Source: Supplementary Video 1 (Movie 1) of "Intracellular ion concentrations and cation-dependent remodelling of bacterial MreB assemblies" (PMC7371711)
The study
The authors measure ion levels in three bacteria, then purify MreB from several species and test in vitro how salts and divalent cations affect its polymers, using light scattering and confocal microscopy.

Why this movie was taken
It is the time-lapse of the calcium test on MreB from Leptospira interrogans. There are no cells: the protein was expressed in E. coli, isolated as polymers by filtration, and labelled on cysteines with Alexa488-maleimide. Green is labelled MreB; it does not report calcium. The polymers lie on a slide under a coverslip in high salt (300 mM KCl, 2 mM MgCl2, 0.1 mM CaCl2), and 2 mM CaCl2 is added. Whether the first frame precedes the addition is not certain. Single panel, 100 frames; the printed clock runs from 0 to 605.38 s, about 6.1 s per frame if evenly spaced. No scale is given.

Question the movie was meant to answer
Do the shape, size or motion of MreB assemblies change over about 10 min with added calcium, and if so how?

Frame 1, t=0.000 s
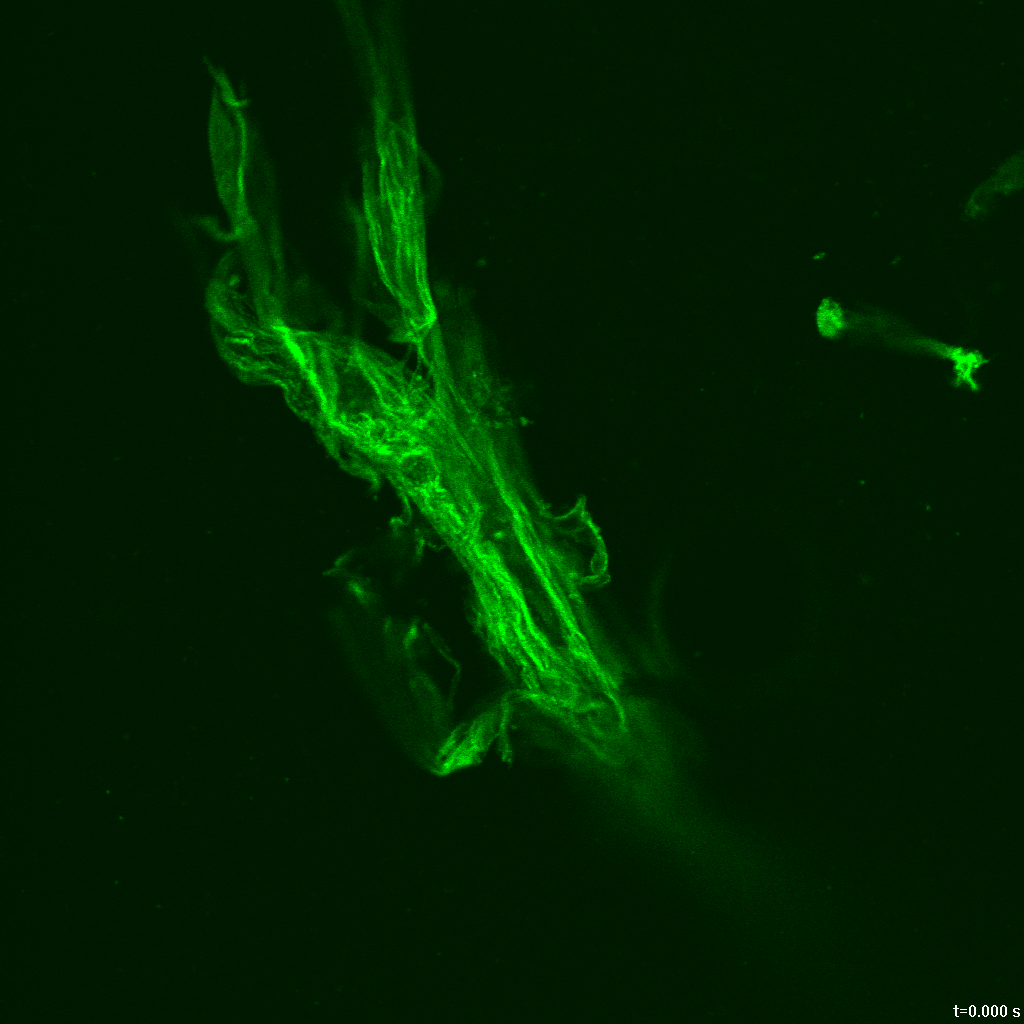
The system is purified MreB, the bacterial relative of actin, with no cell around it. In other bacteria, MreB subunits bind ATP and join into paired protofilaments (PMC4051119) that lie against the inner membrane and help steer cell wall synthesis, keeping rods in shape. Here membrane, wall enzymes and partner proteins are absent, so the ions and the polymers' own contacts are left to set how they pack. MreB filaments are only nanometres wide, so each strand visible here must be a bundle of many, or the edge or fold of a thin sheet; the authors describe similar cables in this high-salt buffer as interlaced, curved ribbon-like sheets.

The Leptospira MreB is already heavily assembled. Strands run side by side along a thick cable, which frays into ribbons and loops at its edges and tangles into a meshwork midway; a thin side arm bends away near its lower end. The dark surroundings suggest little free labelled protein, as expected after filtration, though dilute monomer could go undetected. The cable's fading lower tail probably leaves the focal plane rather than ending there. A smaller assembly lies apart, its two bright ends joined by a faint middle.

The experiment asks whether 2 mM calcium, perhaps by bridging negatively charged filament surfaces or altering subunit contacts, makes these bundles tighten, bend, move or fall apart. In Bacillus, both magnesium and calcium promote networks of MreB filaments (PMC7641798). Since calcium may already be present, this is a starting reference, not a proven untreated state.

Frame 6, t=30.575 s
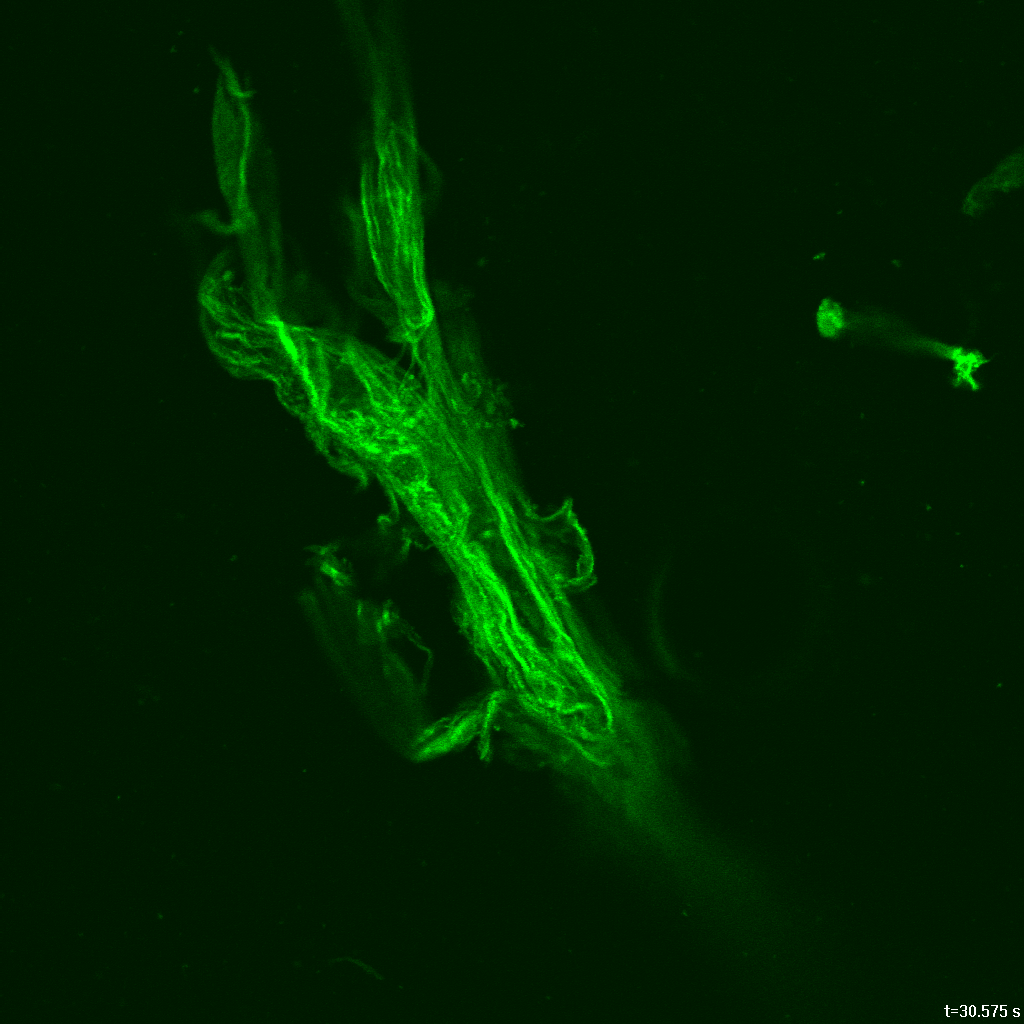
The MreB cable holds together but is pushed and bent as one connected, flexible body. It barely moves for about 12 s. Near 18 s its lower part lurches toward the side arm, so fast that the scan shows a break there. It then springs partly back, and by 30 s it has shifted again. The side arm and loose strands beside it travel farther than the main cable, while the upper trunk moves little, as if anchored or stiffer there. The small separate assembly stays put, which rules out simple stage drift.

A lurch with recoil suggests elastic bundles tugged from outside, probably by fluid flow from the calcium addition or a settling coverslip; a faint strand and a few specks newly in view fit moving liquid. A calcium-driven release of tension within the cable remains possible. I see no clear tightening, growth or dissolution: the strands newly sharp at the lower end have probably tilted into focus.

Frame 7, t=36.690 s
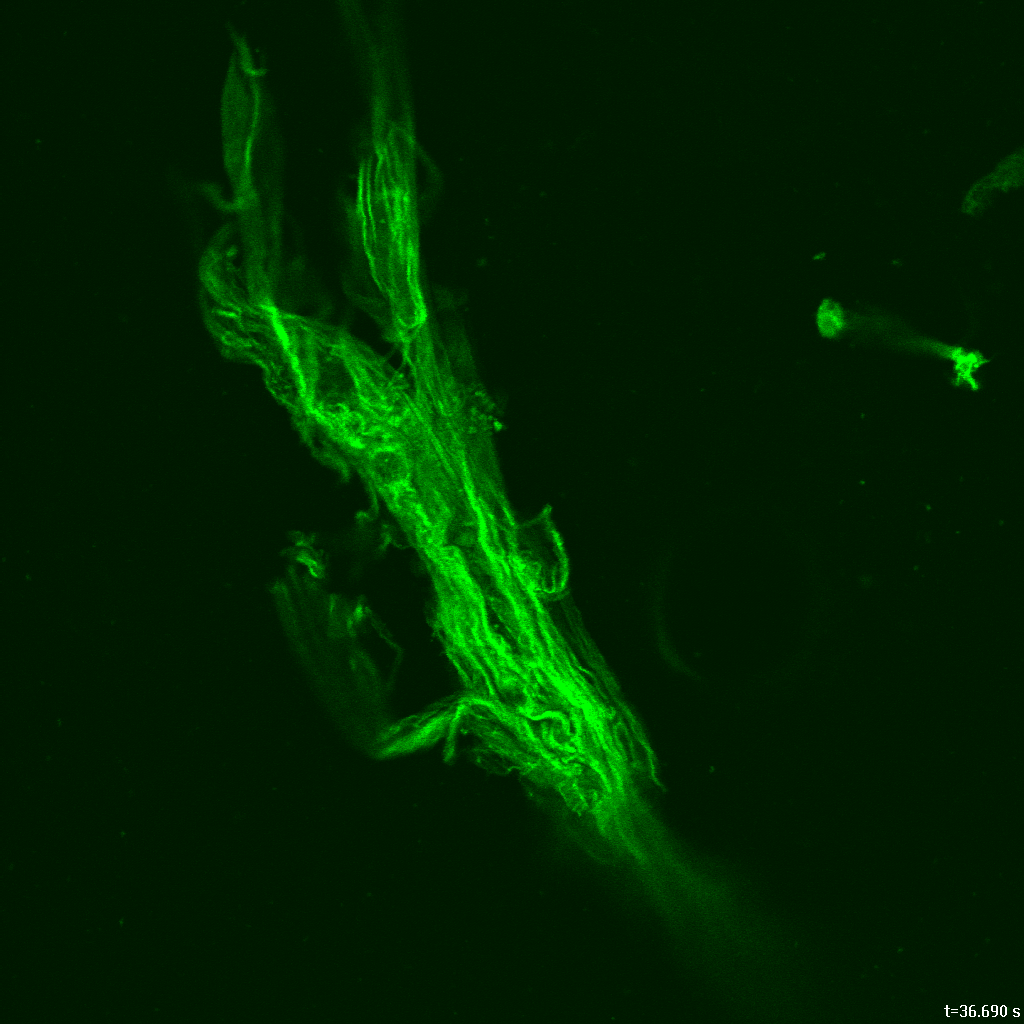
The MreB cable swings again as one connected body, turning about its upper part. Within one 6 s frame the lower cable and side arm shift together toward the arm's side, while the frayed ribbon at the opposite end tips the other way, like a lever, and the straight upper trunk barely moves. The hollow ring in the mesh and the loop on the flank are carried along nearly unchanged, so the contacts between bundles hold.

Many parallel strands sharpen in the lower cable, extending into what was haze. Six seconds is short for so much new assembly, so this end has probably tilted into focus. The gap between its main strands looks narrower, but the cable as a whole does not, so calcium-driven tightening is not shown.

The separate assembly and several specks near it stay still, probably held on glass, while the faint free strand has left view. That still favours local flow or settling, though internal stress could contribute.

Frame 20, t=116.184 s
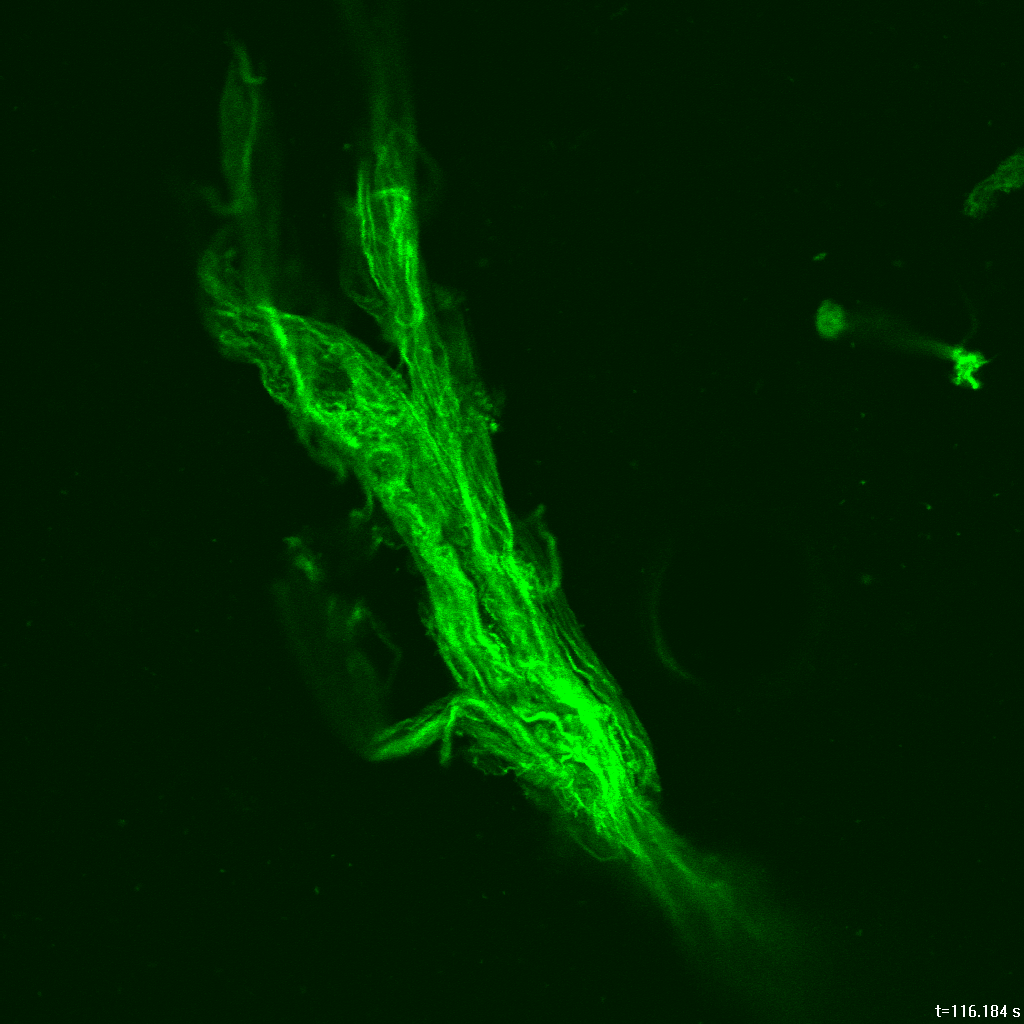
The MreB cable mostly rests over the next 80 s, keeping its length, branching and overall width, but a brief kick breaks the calm. Near 80 s the lower cable drops into haze partway through the scan, along a sharp line, while the strands above that line stay crisp and in place. By the next frame it is bright and continuous again, so it probably tipped out of focus and came back within about 6 s rather than dissolving. At 92 s the lower cable and side arm then step slightly toward the arm's side, with displacement growing from the trunk downward, as if turning about the upper part again.

The bundles remain joined through this: the hollow ring and bent side arm move only a little. After the kick and step, the lower strands are brighter and more crowded and the hazy tail resolves into separate threads, while the flank loop and loose strands by the side arm fade. Bleaching alone would not brighten one end. Most likely the tilt has left a different depth of the cable in focus. Some focal drift is also likely, because the separate assembly's rounded end dims while a faint thread appears by its other end.

Sudden, partly reversed motion fits mechanical disturbance better than calcium steadily driving the cable. Local calcium-driven packing at the lower end remains possible, but the outline has not narrowed there, and no strand visibly shortens or dissolves.

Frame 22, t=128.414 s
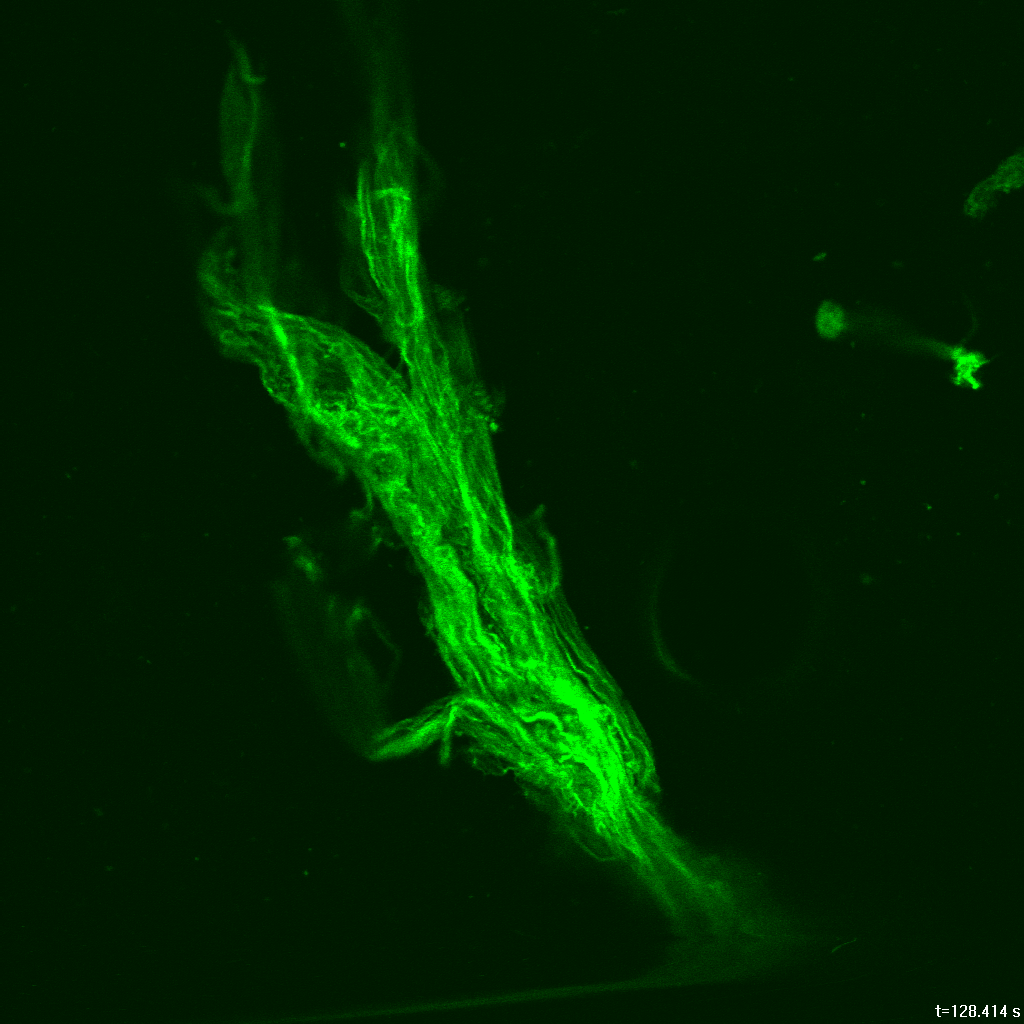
The MreB cable is quiet for most of this interval, then its lower tail is probably hit by a new, sudden disturbance. Through 122 s, and in most of the 128 s frame, the ring, side arm and crowded lower strands keep their places, so the bundles neither visibly tighten nor come apart. Then the hazy tail no longer fades out along the cable's axis: it bends abruptly into a faint streak running toward the side arm's side.

Six seconds is short for a new bundle that long. Because each frame is scanned line by line, the tail more likely swept sideways while its last lines were being recorded; a small speck beside it is smeared the same way. The stillness above, scanned earlier, cannot show whether the whole cable or even the slide moved. Renewed flow or coverslip movement is my best guess, though an advancing liquid edge could also draw such a line. Like the brief kick near 80 s, this comes after tens of seconds of rest, so the force seems to act in bursts rather than steadily.

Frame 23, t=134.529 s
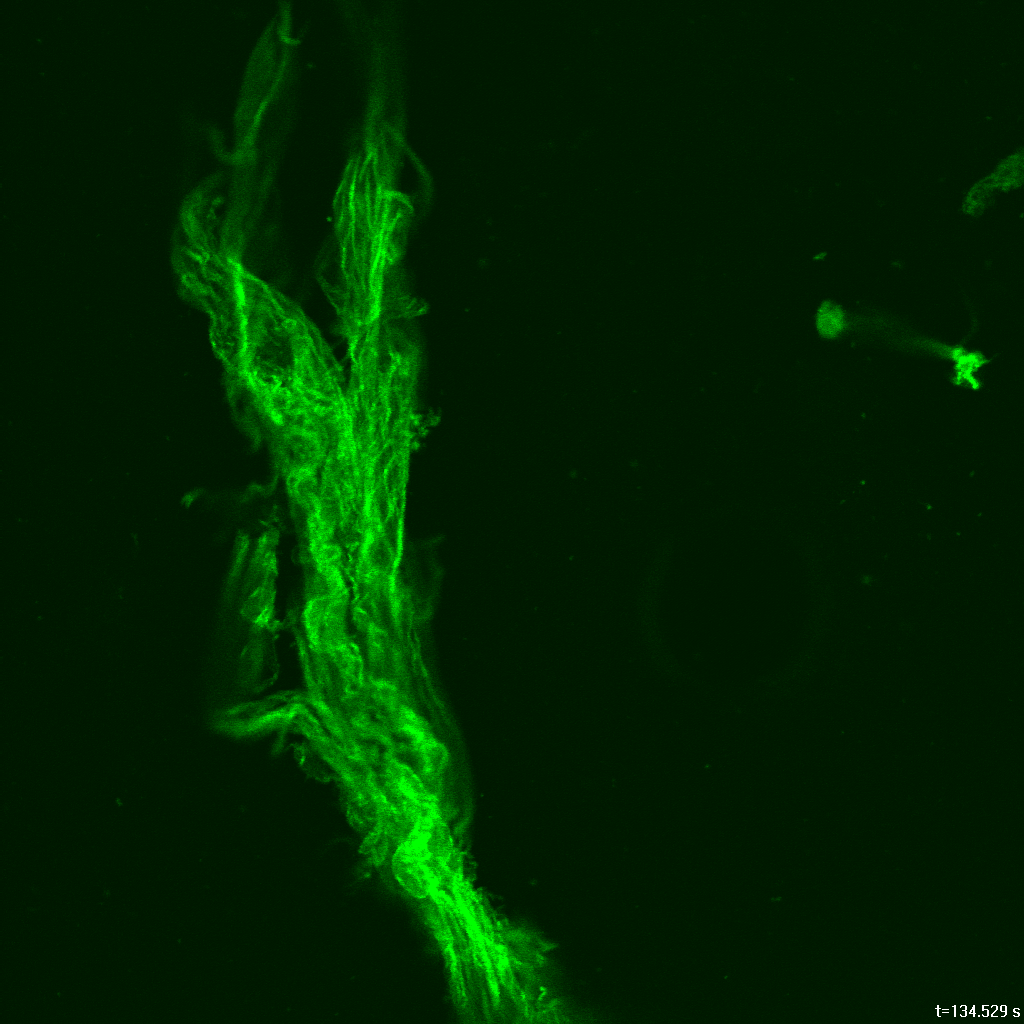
The MreB cable is thrown sideways again, swinging as one joined body and bending. Its lower part and side arm sweep far toward the arm's side, the upper trunk hardly moves, and the tip of the frayed ribbon tips the opposite way, repeating the earlier lever motion at larger scale. The faint streak below has gone, which supports a tail caught mid-sweep rather than a new bundle or liquid edge. The separate assembly keeps its place, so the slide did not move; local flow or a disturbed coverslip remains my best guess for the force.

The span from fork to side arm is nearly unchanged, so the swing does not reflect contraction along the cable. The cable seems slimmer, but its flank strands and hollow ring have blurred while the loose strands by the side arm have sharpened, so it has probably rolled or tilted. Wavy, folded strands lower down may be slack bundles buckling. Calcium-driven packing is still not shown.

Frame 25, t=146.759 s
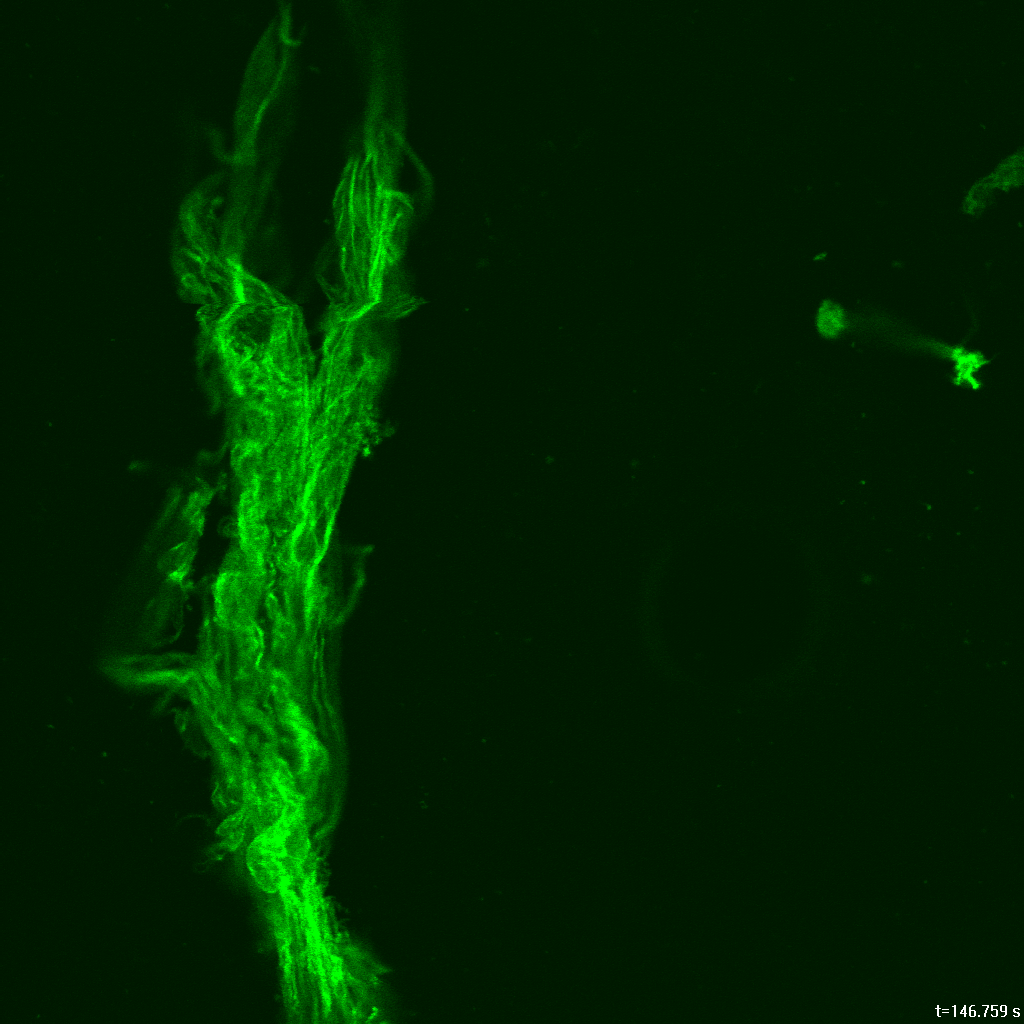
The MreB cable holds its new position for about 6 s without springing back, then jolts again toward the side arm's side. The jolt comes mid-scan: above a line at the fork the strands still sit in their old places, while below it everything is displaced, so the sharp kinks there are recording breaks, not bent bundles. The jump spans only a few scan lines, probably well under a second, far too fast to be assembly. The top was scanned beforehand and cannot show whether it moved.

Displacement grows from the ring to the lower tail while the separate assembly stays put, so the cable again rotates as a joined body. Hold-and-jump motion suggests stick-slip, with flow or coverslip drag straining weak contacts with the glass until they give, though this is a guess.

The knot and wavy folds survive the swing almost unchanged, weakening my suggestion that they are slack bundles buckling; they look built in. The cable has not narrowed or frayed further, so calcium-driven packing is still not shown.

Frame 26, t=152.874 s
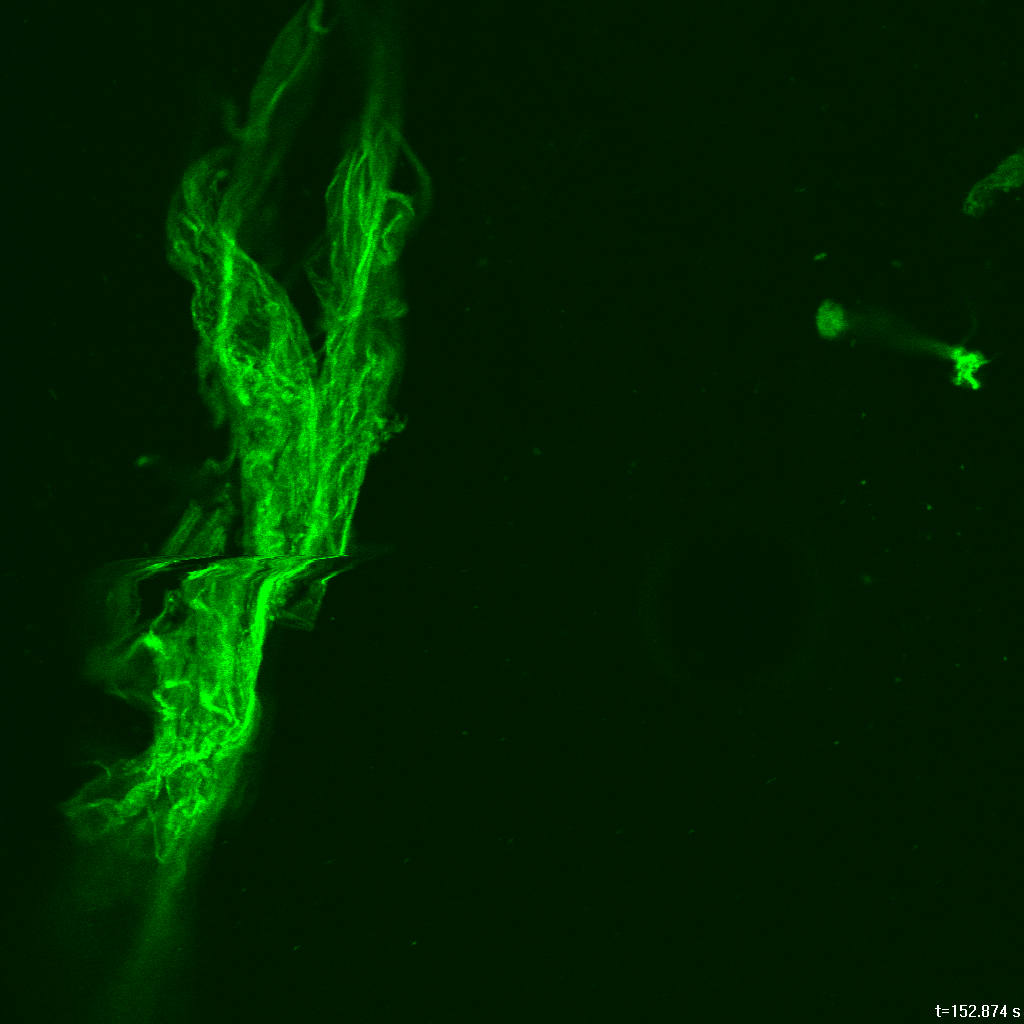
The MreB cable is thrown toward the side arm's side yet again, larger this time and caught mid-scan below the fork. Strands smear almost sideways, then curve back along the cable within a few dozen scan lines. If scanning fills the 6 s frame, that is a burst of a few tenths of a second that quickly slows, as expected for a flexible body dragged or released in viscous liquid. A speck scanned after the break stays put, so the slide did not jump, while several others nearby appear as short streaks slanting the way the cable went. That strengthens the case for flow.

Above the break, the earlier kinks are gone, confirming they were recording artefacts, and the frayed ribbon has tipped the opposite way, so the last jolt also levered the upper end.

Below it, the strands cannot be matched confidently. The bright tail is now haze pointing toward the arm's side, probably swung out of focus rather than dissolved. The narrower, folded outline fits rolling or bending, not demonstrated calcium-driven packing.

